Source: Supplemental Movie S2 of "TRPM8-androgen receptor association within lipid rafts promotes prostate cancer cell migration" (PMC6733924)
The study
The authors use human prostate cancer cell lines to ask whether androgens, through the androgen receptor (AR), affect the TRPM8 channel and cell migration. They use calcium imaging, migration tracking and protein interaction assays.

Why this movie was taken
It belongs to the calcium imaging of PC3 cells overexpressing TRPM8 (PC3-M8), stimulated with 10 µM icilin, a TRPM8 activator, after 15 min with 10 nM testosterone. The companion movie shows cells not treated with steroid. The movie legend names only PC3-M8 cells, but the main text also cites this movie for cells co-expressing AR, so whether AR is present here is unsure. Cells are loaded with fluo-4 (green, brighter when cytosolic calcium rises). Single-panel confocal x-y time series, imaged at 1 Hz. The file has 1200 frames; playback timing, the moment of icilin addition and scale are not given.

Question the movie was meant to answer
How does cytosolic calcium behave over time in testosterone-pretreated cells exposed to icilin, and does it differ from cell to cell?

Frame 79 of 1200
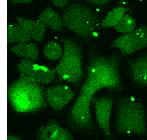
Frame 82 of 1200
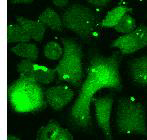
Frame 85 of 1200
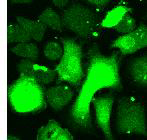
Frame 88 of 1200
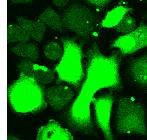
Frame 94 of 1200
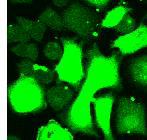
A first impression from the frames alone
One full-size calcium surge, then only weak irregular fluctuations. Seen: every strong responder makes one steep rise to the display limit and no clipped region returns there in the remaining ~1000 frames; later rises are roughly a tenth to a half of the local level. In the companion movie without steroid, as noted earlier, most responders surge again. Inference: testosterone may spare the first icilin response but remove the ability to repeat it, through less TRPM8 activity, poor ER refilling or lasting desensitization. Each condition is a single field and AR status is unknown.

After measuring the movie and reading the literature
Testosterone-treated cells surge once, then stay low
In one testosterone-treated field, 11 of 11 strongly responding prostate cancer cells answered icilin with a single large calcium rise and then only smaller ones, while most untreated cells surged repeatedly; the paper already plots and reports this for the same two fields.

What cannot be tested comes first. The movies give one field per condition, the display clips the first peak, and no second icilin pulse or store test was found. The cause is therefore not shown by the movies.

What is seen is clear. In the testosterone field, 11 of 11 strong responders make one large calcium surge and 0 of 11 makes a second at any of five absolute threshold pairs. In the steroid-free field, 9 of 10 surge again at the main threshold pair and 6 to 10 of 10 across the five. Pixels agree without cell outlines: 4 of 5097 clip again here, 2896 of 3600 there. Drift, fading of 8-25% in non-responders and looped frames do not explain this.

The wording 'only weak' needs narrowing. When any renewed rise of 30 grey levels counts, 7 of 11 testosterone cells also rise again; at 50 it is 2 of 11 and at 70 one, the slender cell. Some of this is slow creep. Late rises of 12-52% exceed the 4-11% of non- or barely responding cells in the same field, but a non-responder in the other movie shows 19%, probably spill-over, so the smallest rises are uncertain. Two of the 11 first surges stop just short of the display limit as ROI means.

The finding is the paper's own. This is the field of Fig. 2B, labelled PC3 M8 + AR with testosterone, and the companion is Fig. 2A. The movie legends omit AR. The text states that testosterone attenuates the transient and abolishes oscillations when AR is present, citing this movie.

AR-dependent reduction of TRPM8 activity is the best explanation, about 75% likely. Cells without AR keep oscillating after testosterone (Fig. S2), M8-B stops running oscillations (Fig. 1), and basal calcium falls only with AR (Fig. 3F). But group figures report amplitude and signal mass, not repeats per cell, so the direct evidence for lost repeats is these 11 cells and seven overlapping published traces. A denser field or altered store refilling could contribute. 'Spares the first response' fails on average: Fig. 2C shows it roughly halved, though five of seven plotted cells peak near normal.

The nearest other paper opened, PMC4627303, uses far higher hormone for hours. What is left undiscussed is the small late activity and whether repeats fail before the first surge does: a minor lead from one field.

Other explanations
1) Field difference (more crowded, many non-responders, perhaps less TRPM8): could contribute and is not excluded by the two movies; against as whole cause, n=45 vs 44 with lower signal mass (Fig. 2D). About 10%. 2) AR-dependent change in ER refilling or desensitisation independent of TRPM8 inhibition: untested. About 10%. 3) Direct testosterone action without AR: against, Fig. S2. About 3%. 4) Bleaching, drift, looped frames or display: against, same measure finds repeats in S1; checks. Under 2%. Reader's subclaim that the first response is spared: not measurable under clipping; contradicted on average by Fig. 2C (about 3.2 vs 5.9 dF/F0), while five of the seven plotted TST cells still peak at about 4.5-6.

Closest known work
PMC6733924 (opened, the source): same cells, same movie and same conclusion; nothing substantial is left as new. What it leaves undiscussed is the weak late fluctuation. PMC4627303 (opened, passages): nearest other paper; TRPM8 calcium uptake after 1 µM DHT or testosterone for hours in LNCaP, PC3 and HEK-TRPM8 cells; differs in dose, duration and readout, and my search words found no icilin-oscillation result in it. PMC5355063 and PMC3522609: abstracts only, not opened.

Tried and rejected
Drift, bleaching and looped frames tested and rejected. Single-threshold dependence tested: the sign of the contrast holds in all eight counts, but the size varies, and at a 30-grey-level rise it is weak (7 of 11 vs 10 of 10, P=0.09 by cell). Cell-level P values treat cells of one field as independent, so are not used as evidence. Shared cause of late fluctuations: correlations run from -0.36 to 0.54, so a partly shared slow component is not excluded. First-peak comparison abandoned because of clipping.

